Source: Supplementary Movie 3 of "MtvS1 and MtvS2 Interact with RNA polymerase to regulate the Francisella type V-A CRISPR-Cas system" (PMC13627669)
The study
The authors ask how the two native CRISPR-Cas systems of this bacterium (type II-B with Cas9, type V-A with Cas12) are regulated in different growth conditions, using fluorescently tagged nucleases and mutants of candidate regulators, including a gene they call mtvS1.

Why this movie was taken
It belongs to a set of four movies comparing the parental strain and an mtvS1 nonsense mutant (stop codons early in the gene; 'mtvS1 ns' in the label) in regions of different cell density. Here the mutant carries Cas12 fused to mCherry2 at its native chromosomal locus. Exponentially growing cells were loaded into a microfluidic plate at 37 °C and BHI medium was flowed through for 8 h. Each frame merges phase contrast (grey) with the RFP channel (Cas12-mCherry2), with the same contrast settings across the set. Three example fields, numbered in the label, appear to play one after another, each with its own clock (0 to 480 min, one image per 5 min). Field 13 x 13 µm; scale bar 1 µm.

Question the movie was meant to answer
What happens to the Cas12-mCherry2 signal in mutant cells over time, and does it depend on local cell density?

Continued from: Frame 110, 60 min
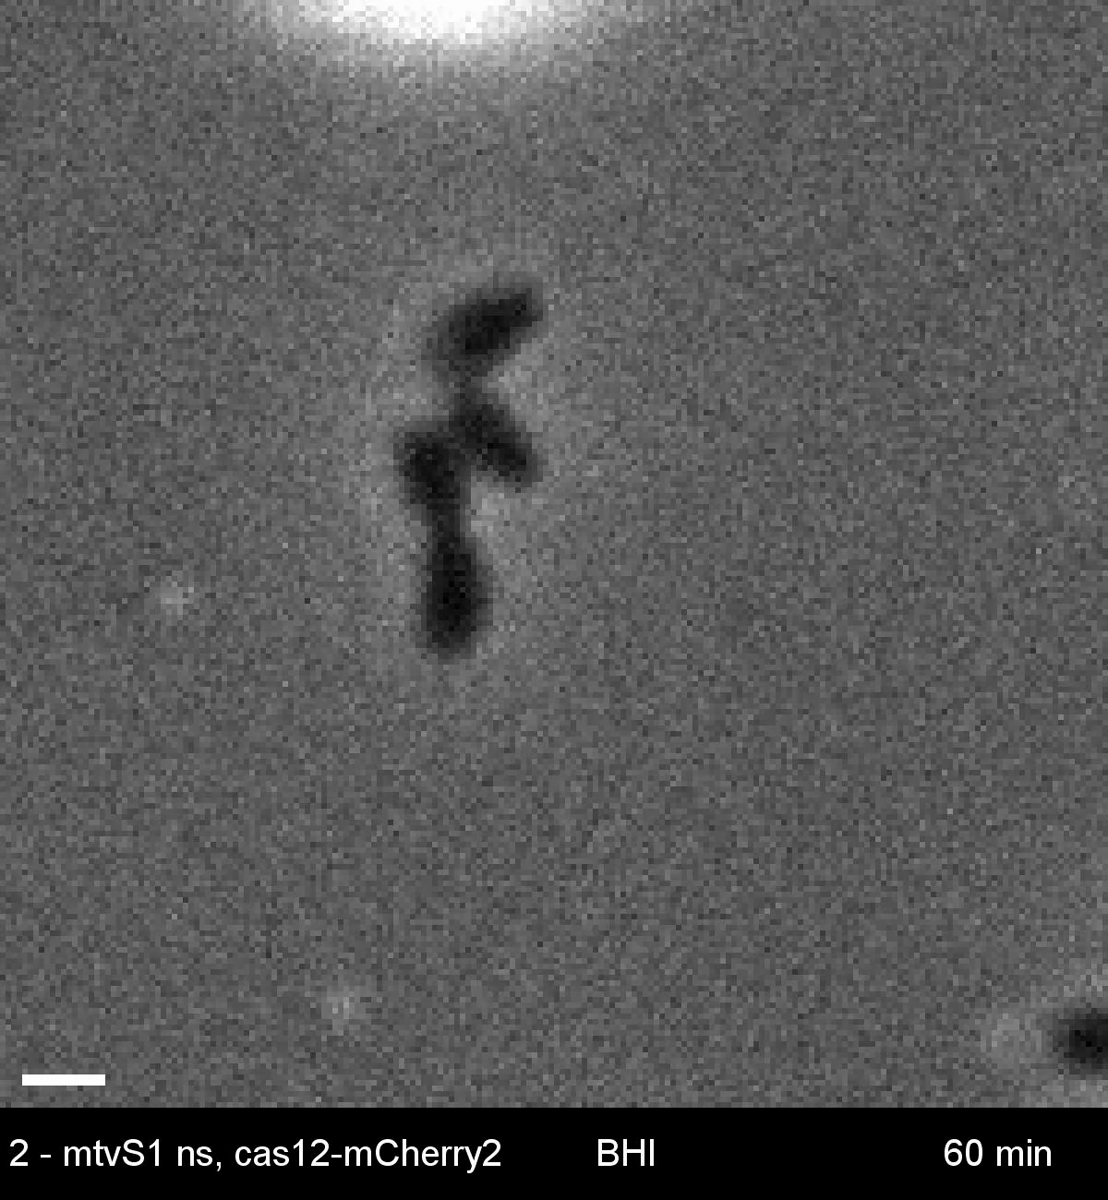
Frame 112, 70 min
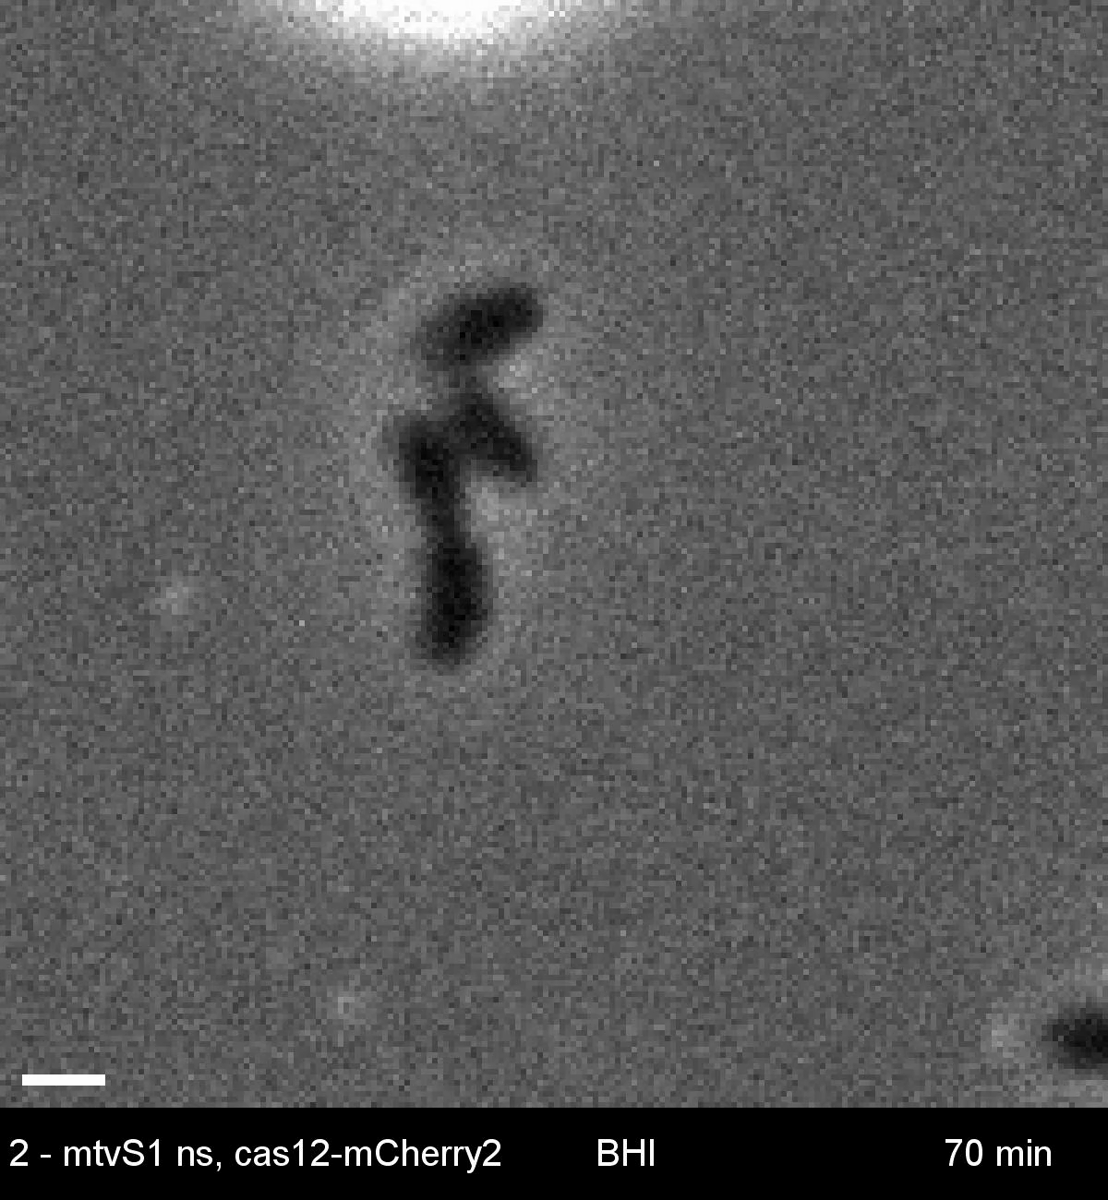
Both daughters of the earlier divider are already elongating, while their partner keeps lengthening without visibly separating. In the partner, the whole constricted body grows from roughly 2.8 to 3.0 µm, about what a cycle of an hour or a little more would give in ten minutes. Its waist began to narrow at about 50 min, only slightly after the first cell's, and reached an apparent 0.4 µm by 60 min, but it is no deeper now. The two cells therefore started constricting almost together, and it is the final parting that differs. The partner may be slow to finish its septum, or it may already be two sisters held end to end, since sealed cytoplasms cannot be told from an open neck here. Chance differences between sisters would explain either case, and nothing suggests an arrest.

The V-shaped pair stays joined by its faint polar bridge. Slow separation of the last envelope, or adhesion between poles, would explain this and keeps the lineage together, the same behaviour that built clusters in the first field.

Cas12-mCherry2 remains undetectable, as expected at this low density, so crowding has not yet been tested here.

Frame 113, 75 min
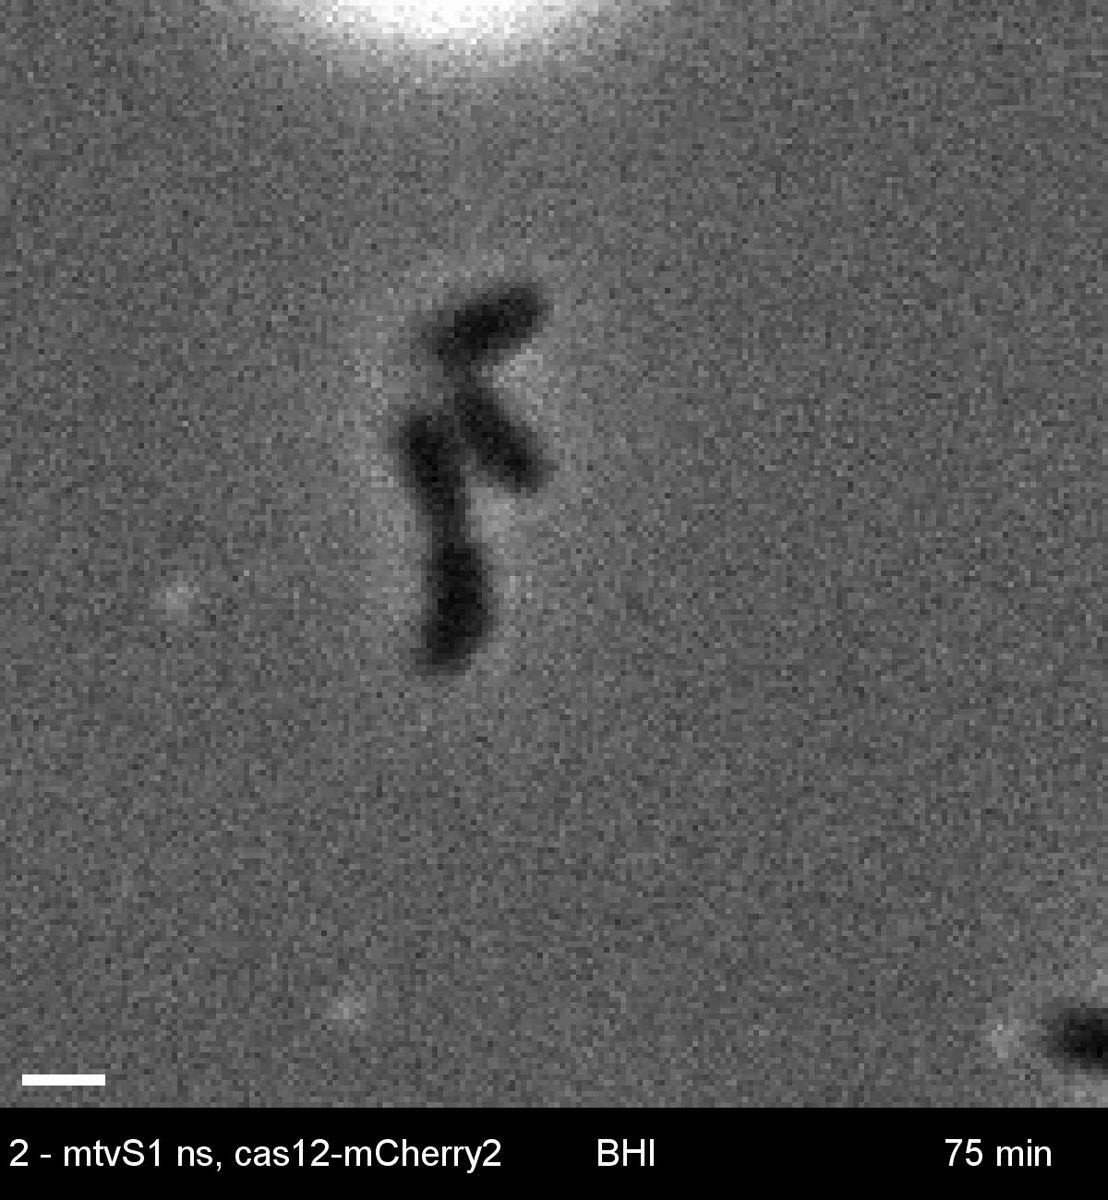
The mutant cells are still in the slow last stage of separation, and little changes in these five minutes. The lagging partner keeps its narrow waist without splitting. Its length stays near 3 µm, so the 0.2 µm gain I reported at 70 min is close to measurement error and gives no reliable growth rate. Its two halves now meet at a slight angle, which may mean that the septal region is becoming flexible, as it does when little envelope still holds daughters together.

The V-shaped sisters remain bridged at their poles. The sister nearer the partner now shows a clearer strip of medium along the partner's flank, perhaps because it has pivoted slightly outward, although sharper focus could contribute. If it did move, that contact was probably loose touching, weaker than the polar link.

Cas12-mCherry2 remains undetectable, and with so few cells this still only samples low density.

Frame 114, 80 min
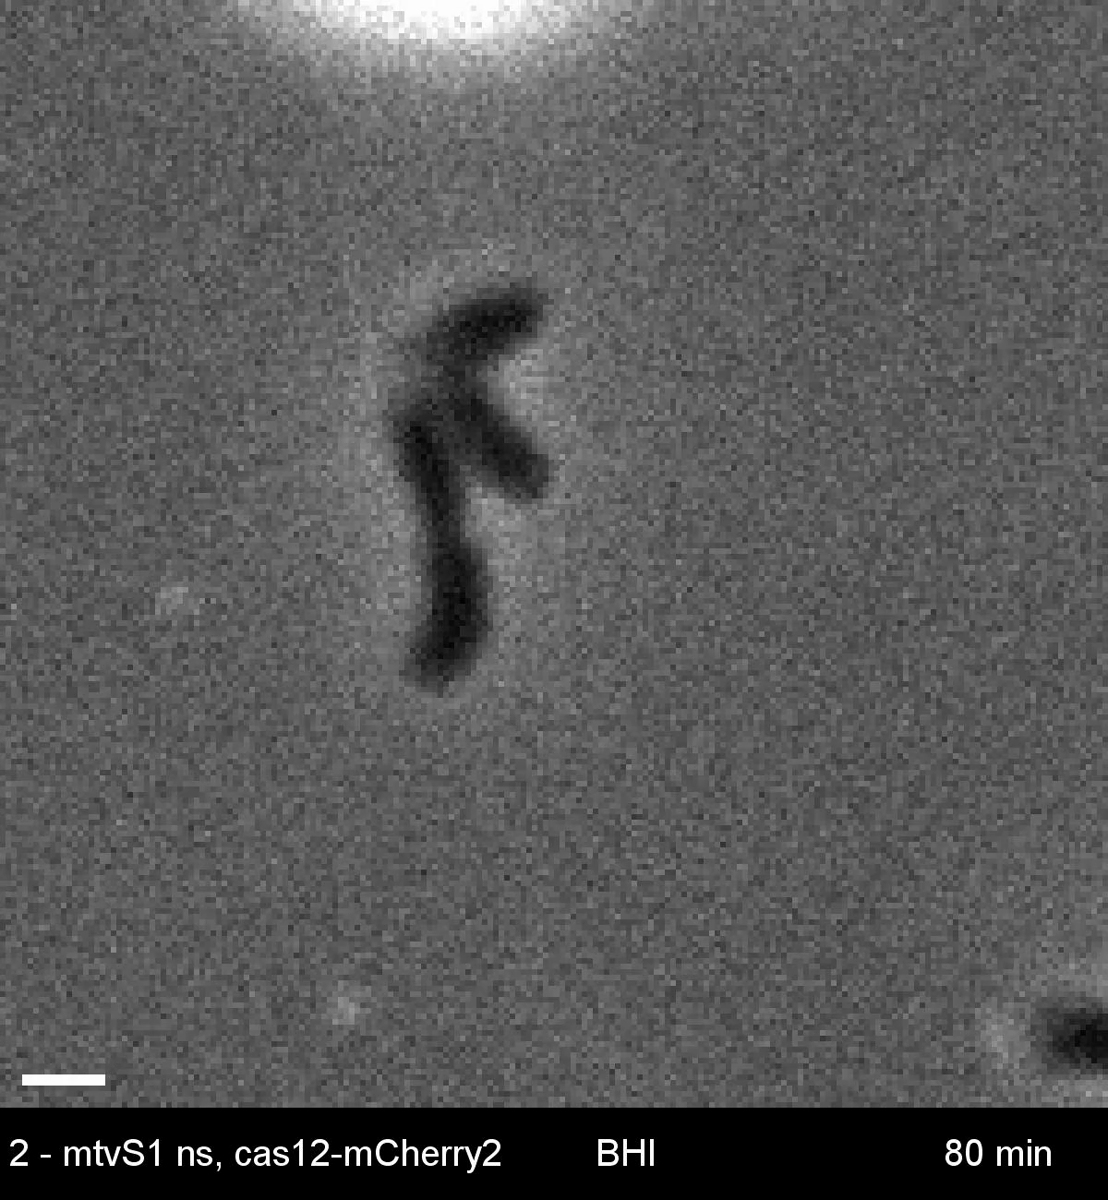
The partner is still one unseparated body, and its daughters seem to keep lengthening while they finish dividing. The cell now spans about 3.3 µm, compared with roughly 3.0 µm at 75 min. A true 10% gain in five minutes would be faster than this mutant's cycle of about an hour, so softer focus probably adds to real elongation here. The waist remains narrow and no deeper.

The half farther from the V-shaped pair now curves along its own length, with its tip swung aside. That bend lies away from the septum, which weakens my idea of a flexible septal hinge. Uneven wall growth, adhesion to the chamber or tilting could all produce it.

The bridged sisters hold their V. The strip of medium that appeared beside the partner has blurred again near the inner poles, so it was probably a focus effect and not pivoting. Cas12-mCherry2 remains undetectable, still at low density.

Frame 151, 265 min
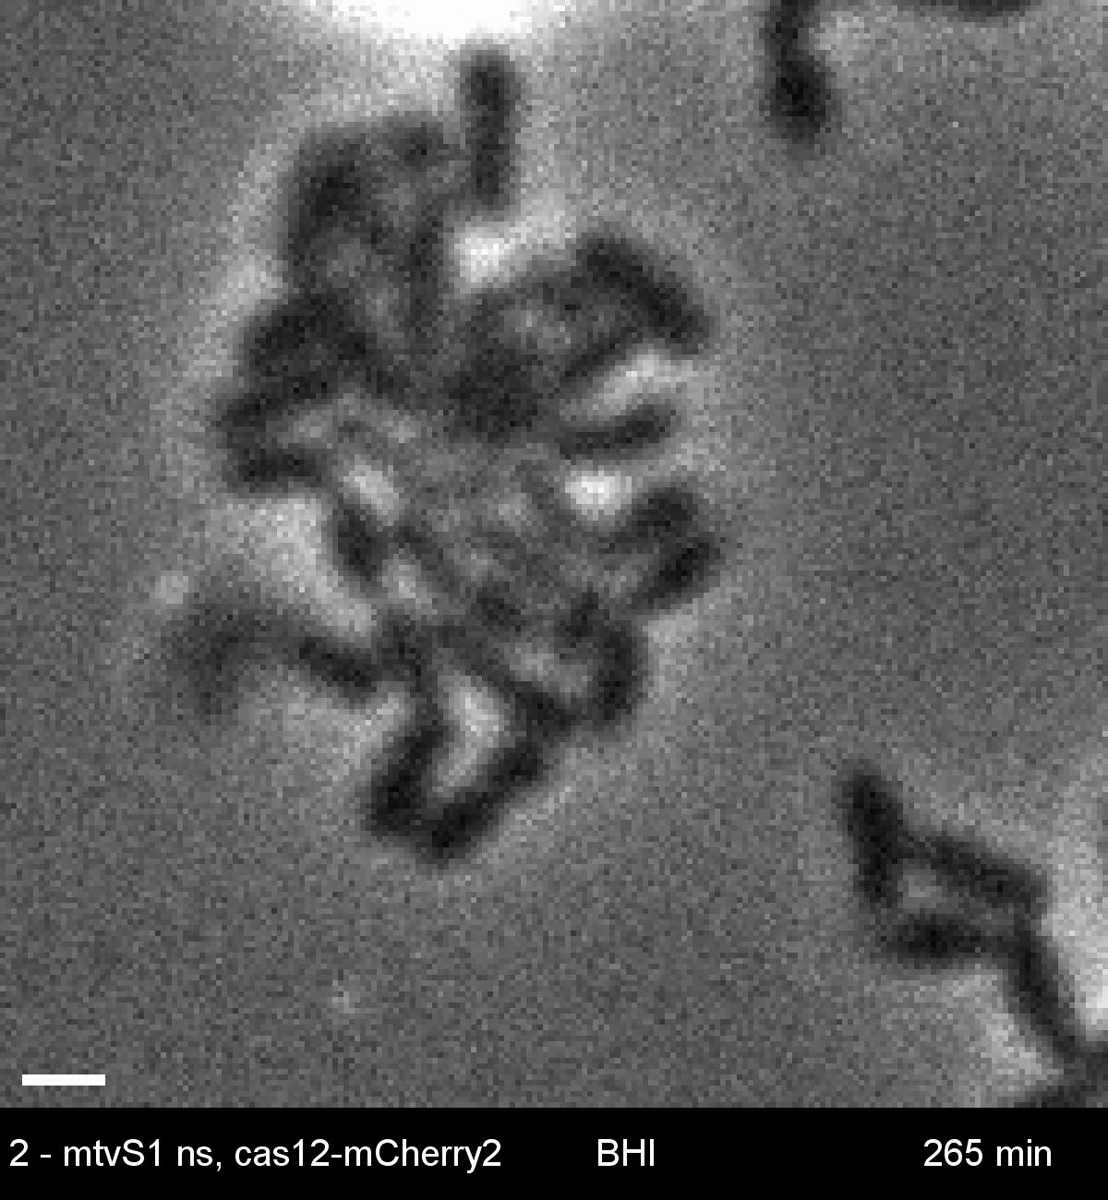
The mutant pair has grown into a folded cluster of roughly 35 cells, a doubling about every hour, without visibly raising Cas12-mCherry2. Cells in the denser centre look no different from those at the rim. Medium still lies between many cells, so this tests moderate crowding only, but it repeats the first field's result. A single-frame RFP streak at 125 min lies in open medium away from every cell and is gone five minutes later, so it is not Cas12 induction.

The cluster probably folds because sisters separate slowly while their poles stay linked: the bend in the partner's far half became the hinge of a sharp V by about 120 min, and cells opposite the chamber structure folded into side-by-side rods by 190 min. That bend was therefore probably an approaching division site, and the partner's "waist" at 60–80 min may already have been two sisters joined end to end.

Blurring in the centre and at one projecting arm suggests tilting or overlap. Two neighbouring groups are also growing into the field: a zigzag chain, whose newest cells now fold side by side, and cells beside the chamber structure since about 160 min. Both remain separate from this cluster and are equally dark in Cas12 terms.

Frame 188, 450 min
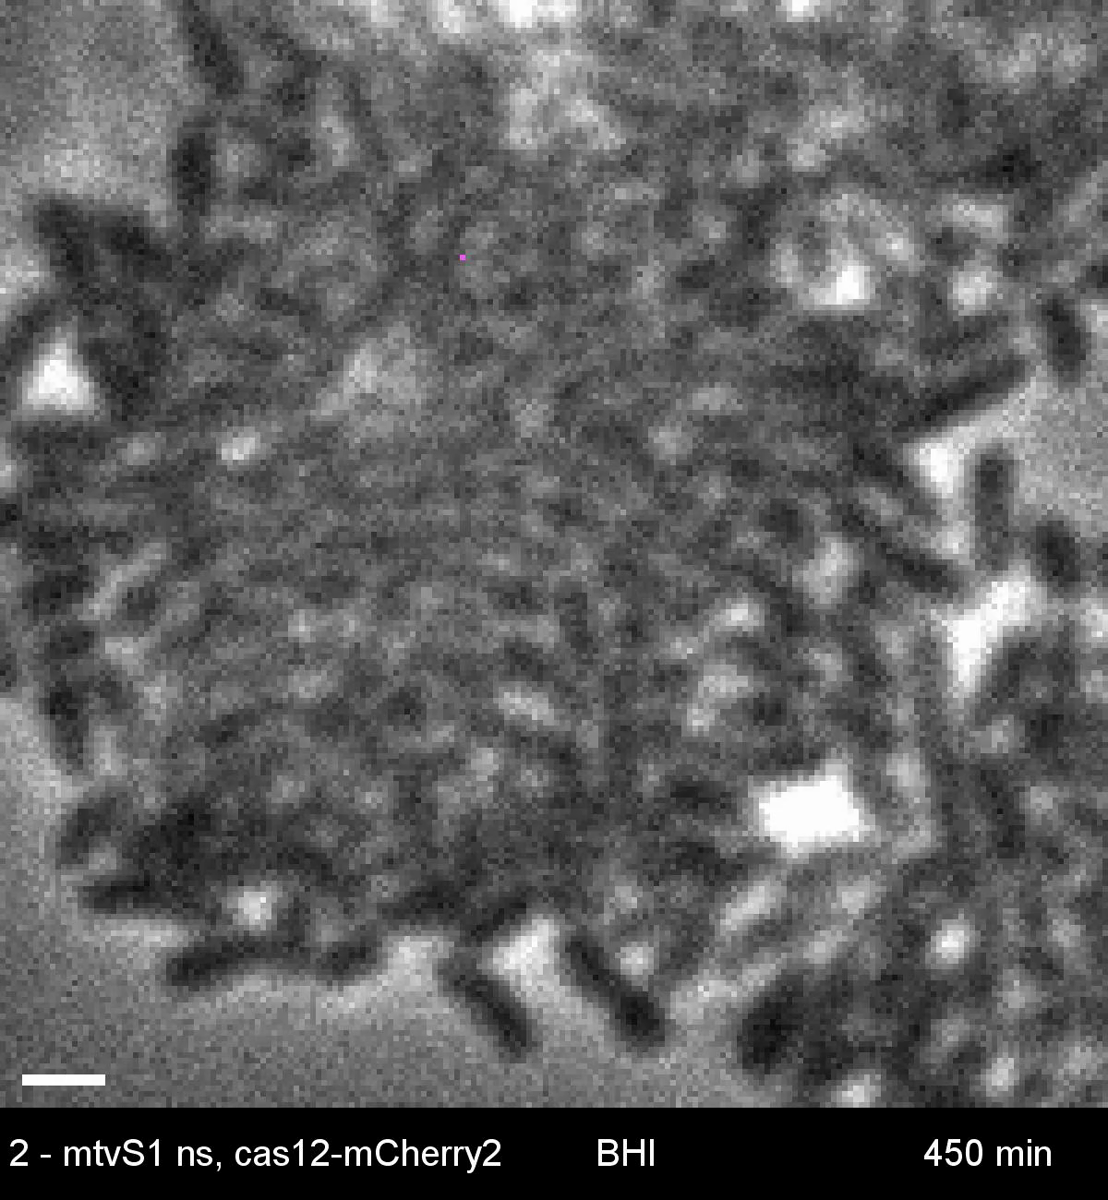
The mutant colony has gone from moderate to heavy crowding, and Cas12-mCherry2 still does not rise. Its cells kept multiplying and pushing outward, meeting cells from outside near the chamber structure by about 355 min. By 420–430 min they also met the former zigzag chain, whose cells had folded into side-by-side rods. The crowd now holds several lineages, and medium trapped along their junction is being squeezed into small pockets as growth continues on both sides.

Discrete rods persist mainly at the open margins and around pockets, while the interior has become a fine mosaic, probably of tilted and overlapping cells. Some growth may therefore be going into depth, so spreading no longer measures division.

The lone one-pixel RFP spot inside the colony is narrower than optical blur allows, so it is probably detector noise, not a Cas12 focus. Parental colonies at this time show Cas12-mCherry2 in the crowded interior while their looser margins stay dim, so the interior is where induction should appear, and here it is dark. This field filled later than the first, reaching about 90% cover near 405 min, so only about 45 min of heavy crowding has been tested. The result agrees with the first field, most simply through persistently low synthesis.

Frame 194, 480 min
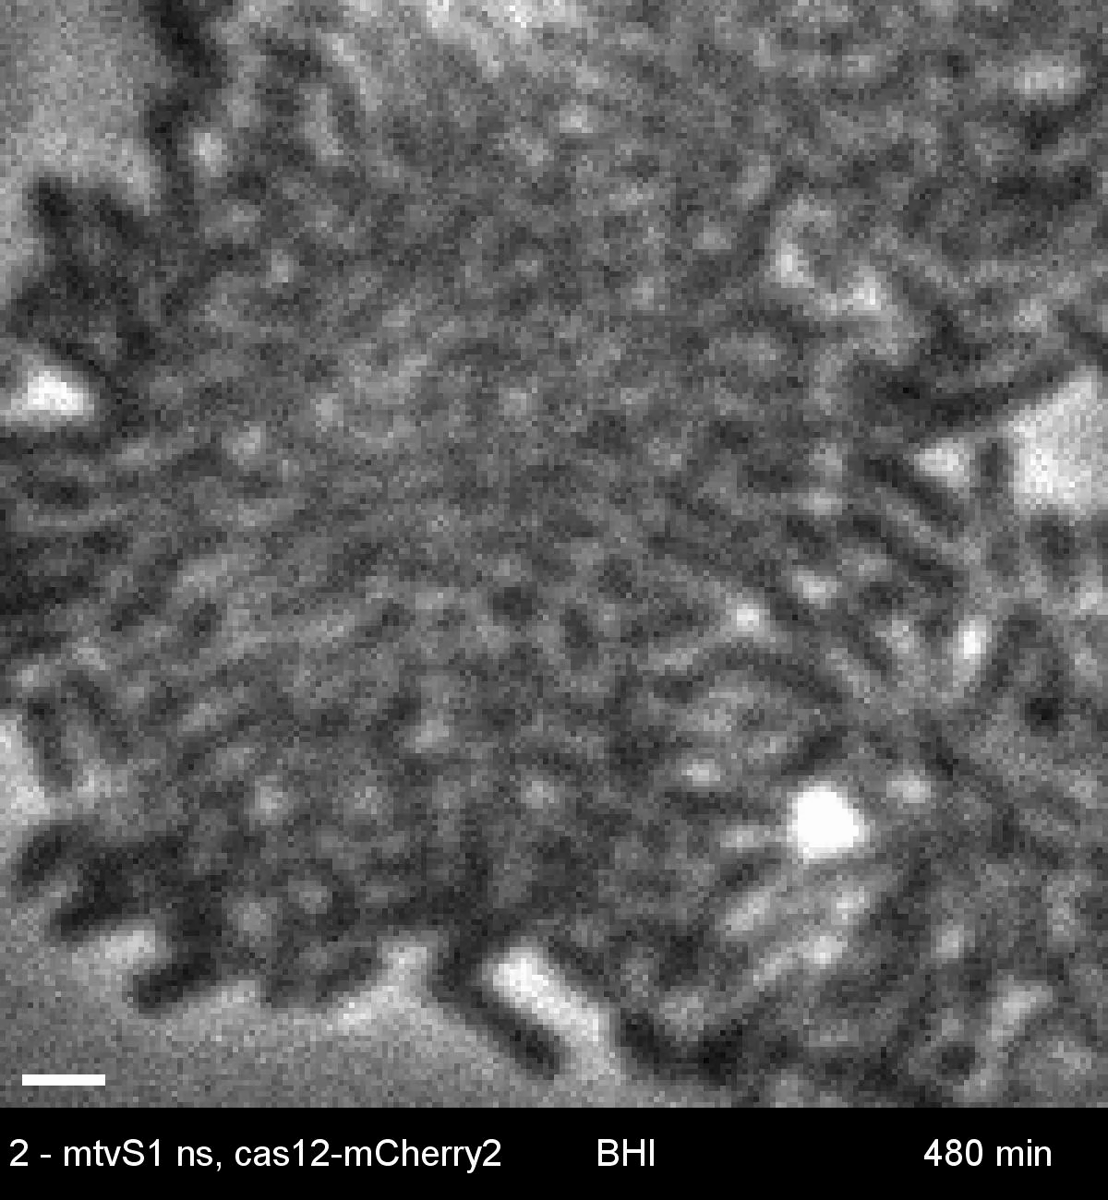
The mutant colony keeps growing into its last medium-filled spaces, and Cas12 still stays below detection as this second run ends. The enclosed pocket shrinks steadily from about 1.3 to 0.9 µm along its longer axis, and the Y-shaped gap between lineages is reduced to a narrow slit. Cells pushing in from all sides, with nowhere else to go, would explain this.

On the free margin opposite the chamber structure, one rod lengthens from about 1.4 to 1.8 µm, roughly what a cycle of about an hour predicts for half an hour. At least some edge cells are therefore probably still growing well. Its neighbour swings nearly parallel to it, and by about 475 min the bay beyond that neighbour has closed, joining the colony to the adjoining lineage.

The one-pixel RFP spot is gone by 455 min, which supports detector noise. Growing edge cells would dilute any Cas12 they make, but the crowded interior is equally dark. It has now been about 90% covered for some 75 min, which lies within the 60–105 min that parental colonies took from similar cover to a clear rise. Missing induction is therefore likely here, though the margin of time is smaller than in the first field.

